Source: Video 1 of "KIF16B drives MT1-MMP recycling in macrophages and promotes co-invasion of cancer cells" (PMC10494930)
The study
The authors work with primary human macrophages, made from blood monocytes. They ask whether the kinesin KIF16B, a microtubule motor, is involved in the intracellular transport of MT1-MMP, a membrane-anchored metalloproteinase that cuts extracellular matrix and is carried inside the cell on vesicles.

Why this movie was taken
It is the first live look at both proteins in the same cell. One living macrophage overexpresses MT1-MMP-mCherry (red, the protease) and KIF16B-YFP (green, the motor); red and green signal at the same place appears yellow. No drug or knockdown is described. It is a confocal time lapse in a single merged panel, cropped to a small region of one cell, so the whole cell outline is not shown. One image every 2.5 s for about 85 s (35 frames), played at 7 frames per second; clock at the top. Exposure 300 ms per channel. Scale bar 2.2 µm; the caption's 10.56/24.3 µm is probably the width and height of the region.

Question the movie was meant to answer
Where are the motor and the protease relative to each other in a living macrophage, and how do their signals behave over time?

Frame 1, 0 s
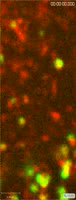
A primary human macrophage moves MT1-MMP, a transmembrane protease, between the cell surface and internal compartments in membrane carriers; at the surface it cuts matrix, and in macrophages it is known to act at podosomes. Kinesins pull such carriers toward microtubule plus ends, usually outward, while dynein pulls them back. KIF16B is a kinesin-3 whose PX domain binds PI(3)P, a lipid of early endosomes, so it could plausibly carry protease that has been internalised and is due for recycling. The movie asks whether motor and protease share vesicles, and whether they stay together as those vesicles move.

At this first moment the cell holds a mixed population. Many small, dim carriers, some elongated, contain MT1-MMP with little detectable KIF16B. Fewer carry both, including one bright, isolated vesicle about 1 µm across. The strongest KIF16B signal sits on crowded compartments at one end of the region, probably clustered endosomes. There the overlap is partial: one elongated structure is KIF16B-rich at one tip, shared along its middle, and has MT1-MMP alone beside its other end. This could mean separate membrane domains or touching vesicles, though movement between channel exposures can also offset the signals. Overexpression may enlarge endosomes, and a single frame cannot show transport.

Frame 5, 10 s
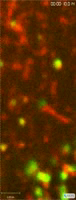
A carrier holding both proteins probably runs out of the crowd at the start. A double-positive spot at the edge of the crowd at 0 s is gone by 3 s, when a KIF16B patch appears about 2.6 µm farther out (about 1 µm/s) against a compact MT1-MMP carrier that had no clear motor, and protease membrane now stretches back toward where the spot came from. The patch then slows, covering about 2 µm between 5 and 10 s (0.2, then 0.55 µm/s), with MT1-MMP membrane behind it. A second MT1-MMP element enters at 5 s and is bridged to the first at 8 s, giving a tubule about 3.5 µm long. KIF16B is concentrated at the tubule's front end and by 10 s also faintly lines its shaft. That fits motor pulling on one end, but fusion, or two carriers sharing a microtubule, would look similar. The gap between motor and protease is probably not real: the protease image sits about halfway between successive KIF16B positions, as if recorded about 1.2 s earlier, so any moving carrier would show its motor ahead.

Along one side, another long MT1-MMP tubule sweeps past faster, without detectable KIF16B, so other motors, or endogenous KIF16B, may move it. The bright double-positive vesicle barely moves: sharing the motor does not guarantee transport.

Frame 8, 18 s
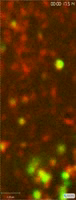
The tubule led by KIF16B now makes a fast run away from the crowded compartments, as expected of a motor drawing membrane along a microtubule. Its KIF16B patch covers about 2.5 µm by 13 s (1.0 µm/s). If the faint patch at 15 s is the same one, it covers another 3.7 µm or so (1.5 µm/s), with the MT1-MMP tubule following and swinging onto a steeper path. Purified KIF16B averages about 0.8 to 0.95 µm/s (PMC10662051, PMC9364601), so the first step is well within its reach and the second is faster than average. Microtubule polarity is not visible, so "plus-end directed" remains inference.

At 13 s the front of the protease tubule lies about halfway between the motor's last two positions, so the apparent gap again follows from the delay between the two images. Once that is allowed for, KIF16B sits at the very front of the tubule rather than ahead of it, still concentrated at one end.

By 18 s neither patch nor tubule can be identified: a short MT1-MMP remnant lies near its last position, but older carriers were there too. The tubule may have left the focal plane, broken up, or run on; motor release or fusion with the surface cannot be concluded. Most double-positive vesicles stay nearly stationary.

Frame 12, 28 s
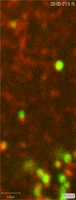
Endosomes carrying both motor and protease switch here between waiting and moving. Along one side, a dim double-positive vesicle travels away from the crowded compartments at about 0.4 to 0.7 µm/s, reaching a stationary double-positive vesicle at 23 s. By 25 s only one spot remains, so it either fused or left.

Another double-positive vesicle, parked since 18 s or earlier, sets off at 28 s: its KIF16B has shifted about 0.7 µm outward, with MT1-MMP about 0.5 µm behind, on the side nearer the crowd. The simplest reading is a start caught between the two images, protease first and motor second, rather than motor gathering at the front. The neighbouring MT1-MMP carrier seems to lose its faint KIF16B at 25 s and is gone from that spot at 28 s. It probably moved off after its protease was recorded and before its motor was: faint motor, then protease, signal lies just beyond. Motor release need not be invoked.

Farther from the crowd, MT1-MMP puncta give way to thin, partly branched threads without clear KIF16B, perhaps recycling tubules. Among the clustered endosomes, one bright compartment resolves into two touching lobes, but no separation follows, so fission is not shown.

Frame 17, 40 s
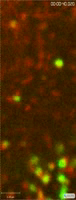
The vesicle that set off at 28 s does run: its KIF16B patch moves about 2.4 µm away from the crowded endosomes by 30 s, at least 0.9 µm/s. It then slows among MT1-MMP elements, some of which were there already, drifts about 1.4 µm sideways by 35 s and by 40 s has stepped about 1 µm back. This slow-and-reverse behaviour suggests a microtubule crossing, dynein pulling against kinesin, or tethering to the neighbouring membrane. Vesicles carrying only dynein and KIF16B run, pause and reverse in this way in a purified system (PMC10662051), so no extra regulator is required.

The patch looks mainly KIF16B at 30 and 33 s, flanked by MT1-MMP, and more clearly double-positive from 35 s. The endosome probably kept its protease throughout. At 30 s MT1-MMP lies along its path, roughly midway between the motor's last two positions, as the delay between the images predicts, and the signals come together once the steps shorten. Picking up more protease by fusion remains possible but is not needed to explain this.

Farther out, an MT1-MMP tubule about 4 µm long emerges by 38 s without detectable KIF16B. In the crowd, a motor-rich endosome acquires MT1-MMP along one edge, from a membrane domain or a docked carrier. The bright double-positive vesicle still barely moves.

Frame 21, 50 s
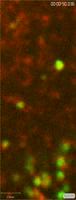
The double-positive endosome that stepped back by 40 s now reverses fully, heading back toward the crowd with both proteins aboard. After short shifts of 0.4 to 0.6 µm at 43 and 45 s, it moves about 1.2 µm between 45 and 48 s (roughly 0.5 µm/s) toward the crowded endosomes, KIF16B in front and MT1-MMP trailing; by 50 s it has paused and the signals overlap again, with a faint protease thread beside it. The protease sits on different sides of the motor at 43, 45 and 48 s, but each time on the side the endosome has just come from and by about half its last step, which is what two images taken about 1.2 s apart would give. Separate membrane domains are therefore not needed to explain it. The shared reversal is informative: motor and protease behave as one unit. KIF16B also appears in front on the way back, so its position does not tell which motor is pulling; dynein, or kinesin on an oppositely oriented microtubule, could do it.

In the crowd, two endosomes regroup with MT1-MMP between their KIF16B-rich parts. A small protease carrier fades beside a motor-rich endosome and is gone by 50 s; fusion or focus loss could explain this. The bright double-positive vesicle remains nearly stationary.

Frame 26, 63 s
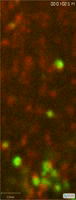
The travelling endosome turns again and again without losing either protein. By 53 s its KIF16B lies about 1.1 µm farther from the crowd, with MT1-MMP still near the old position. It then crosses sideways and back toward the crowd, covering about 4 µm by 60 s (0.5 to 0.6 µm/s), with protease behind. When it halts at 63 s, the signals overlap again. Switching between crossing microtubules, or dynein competing with kinesin, could redirect it. In each of these moves the protease trails broadly along the path just covered, and the gap closes at rest. The delay between the two images can account for most of this, so the motor's apparent lead is not evidence for a motor-rich front; real membrane domains are neither shown nor excluded.

In the crowd, one large endosome is double-positive while slow, then retreats inward by 60 s with MT1-MMP trailing, and overlap partly returns at 63 s, as the same delay would produce. A third, brightening in KIF16B through focus or motor recruitment, drifts sideways with protease briefly behind. The bright double-positive vesicle stays parked.

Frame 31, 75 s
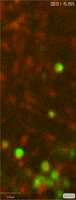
A motor-rich endosome beside the crowd makes one short move and leaves a protease patch behind it. Between 63 and 65 s it shifts about 0.8 µm away from the clustered endosomes (roughly 0.3 µm/s) and then hardly moves. From 68 s MT1-MMP shows two parts: one on the endosome itself, and a separate patch about 1 µm behind, near where the endosome had been, with little KIF16B. The patch stays there, then shrinks and dims by 75 s. The delay between images cannot explain an offset held at rest for about 8 s. A protease-rich domain or bud, or a tethered carrier, fits better; fission is not shown.

In the crowd, the large endosome rounds up as its signals overlap. Its neighbour's MT1-MMP cap weakens by 68 s, and at 70 s a thin protease process about 3 µm long, probably a tubule, reaches out toward the parked endosome. By 73 s it is shorter, and a small carrier with both proteins lies along its course; only a faint streak is left at 75 s. Another dim pair moves sideways, KIF16B ahead, by 75 s, as any moving carrier appears here.

Two isolated double-positive endosomes farther out shift less than 0.5 µm. One is the endosome that turned repeatedly until 63 s; now that it rests, its motor and protease coincide, which supports a shared membrane.

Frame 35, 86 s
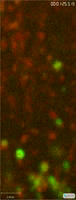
The endosome that turned repeatedly before halting at 63 s starts moving again in the last frame. It has rested for about 20 s with motor and protease together, through 83 s. By 86 s its KIF16B has shifted about 1 µm (0.4 µm/s) sideways and toward the clustered endosomes, while MT1-MMP remains near the old position. Since the protease image is recorded earlier than the motor image, a start between the two is the simplest reading; the movie ends before rejoining can be tested.

The bright vesicle, parked throughout, dims by about a quarter in both proteins between 75 and 86 s, while the motor-rich endosome nearer the crowd keeps its KIF16B; it may be sinking out of focus or losing membrane. Beside it a faint KIF16B spot without clear MT1-MMP appears at 80 s, moves about 1.3 µm toward the crowd by 83 s, then stalls. It may have budded off or entered focus. KIF16B dims everywhere at 83 s, so that is imaging, not motor release.

In the crowd, two motor-rich endosomes meet by 80 s and form an elongated pair or fused body. The MT1-MMP patch behind the bright motor-rich endosome persists, faintly, to 86 s, which strengthens the case for a real protease domain or tethered carrier.

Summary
The macrophage carries MT1-MMP in a mixed set of membranes. Many small puncta and tubules hold protease with little detectable KIF16B, while fewer, brighter endosomes hold both. Motor-rich endosomes stay crowded at one end of the region, regrouping throughout. KIF16B is known to bind PI(3)P on early endosomes (PMC10662051), so the shared membranes are probably endosomal and could return internalised protease to the surface.

Transport is intermittent. A double-positive carrier probably leaves the crowd at 0 to 3 s and joins an MT1-MMP carrier; a tubule about 3.5 µm long forms, with KIF16B concentrated at its front end, and runs outward at 1.0 to 1.5 µm/s before being lost by 18 s. Another double-positive endosome starts at 28 s, runs outward, slows, reverses and turns repeatedly, crossing about 4 µm between 53 and 60 s. It rests with its signals coinciding from 63 to 83 s and sets off again at 86 s. From 68 s a motor-rich endosome stays parked with a separate MT1-MMP patch beside it. One bright double-positive vesicle barely moves for 86 s. Delivery to the surface and matrix cutting are not seen.

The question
Partly answered. KIF16B and MT1-MMP share a subset of vesicles: the bright isolated vesicle and the turning endosome keep both, and several crowded endosomes overlap. Overlap is incomplete, since many MT1-MMP carriers lack detectable KIF16B. The signals also travel together: the turning endosome keeps both through runs and reversals, which supports a shared membrane better than a still image. The apparent lead of KIF16B does not show pulling. The protease image lags by about half a frame (roughly 1.2 s) across the region, so moving carriers look split and resting ones mostly do not. With overexpression, no perturbation and one cropped cell, the movie cannot show that KIF16B drives MT1-MMP transport.

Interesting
1. KIF16B appears ahead whichever way an endosome goes, away from the crowd (28 to 30 s) or toward it (45 to 48 s). On the turning endosome the gap is about half the last step and nearly vanishes at rest, so most of it reflects timing between images, not polarity. A companion movie with the KIF16B C-terminal construct shows the reverse offset, with the protease image ahead, which also points to image order. What survives is KIF16B concentrated at the front of the tubule at 10 to 13 s; I am moderately confident of that. Simultaneous two-channel imaging with labelled microtubule plus ends, plus dynein inhibition, would test whether it pulls.

2. An MT1-MMP patch stays about 1 µm from a nearly stationary motor-rich endosome from 68 to 86 s, shrinking and dimming, while the endosome keeps some protease of its own. It could be a sorting domain, a bud or a tethered carrier. I am fairly confident that the separation is real, because it persists at rest, but not of its cause; super-resolution or correlative electron microscopy, with retromer or sorting-nexin markers, could distinguish these.

3. Long MT1-MMP tubules move or emerge without detectable KIF16B (about 8 to 10 and 38 s), while the brightest double-positive vesicle stays parked. Other motors may serve the tubules (KIF5B and KIF3A/KIF3B are reported to carry MT1-MMP in macrophages; PMC9355896), and motor presence may not be enough for movement. Moderately confident, but endogenous KIF16B is invisible; endogenous tagging and KIF16B knockdown with tracking would test this.

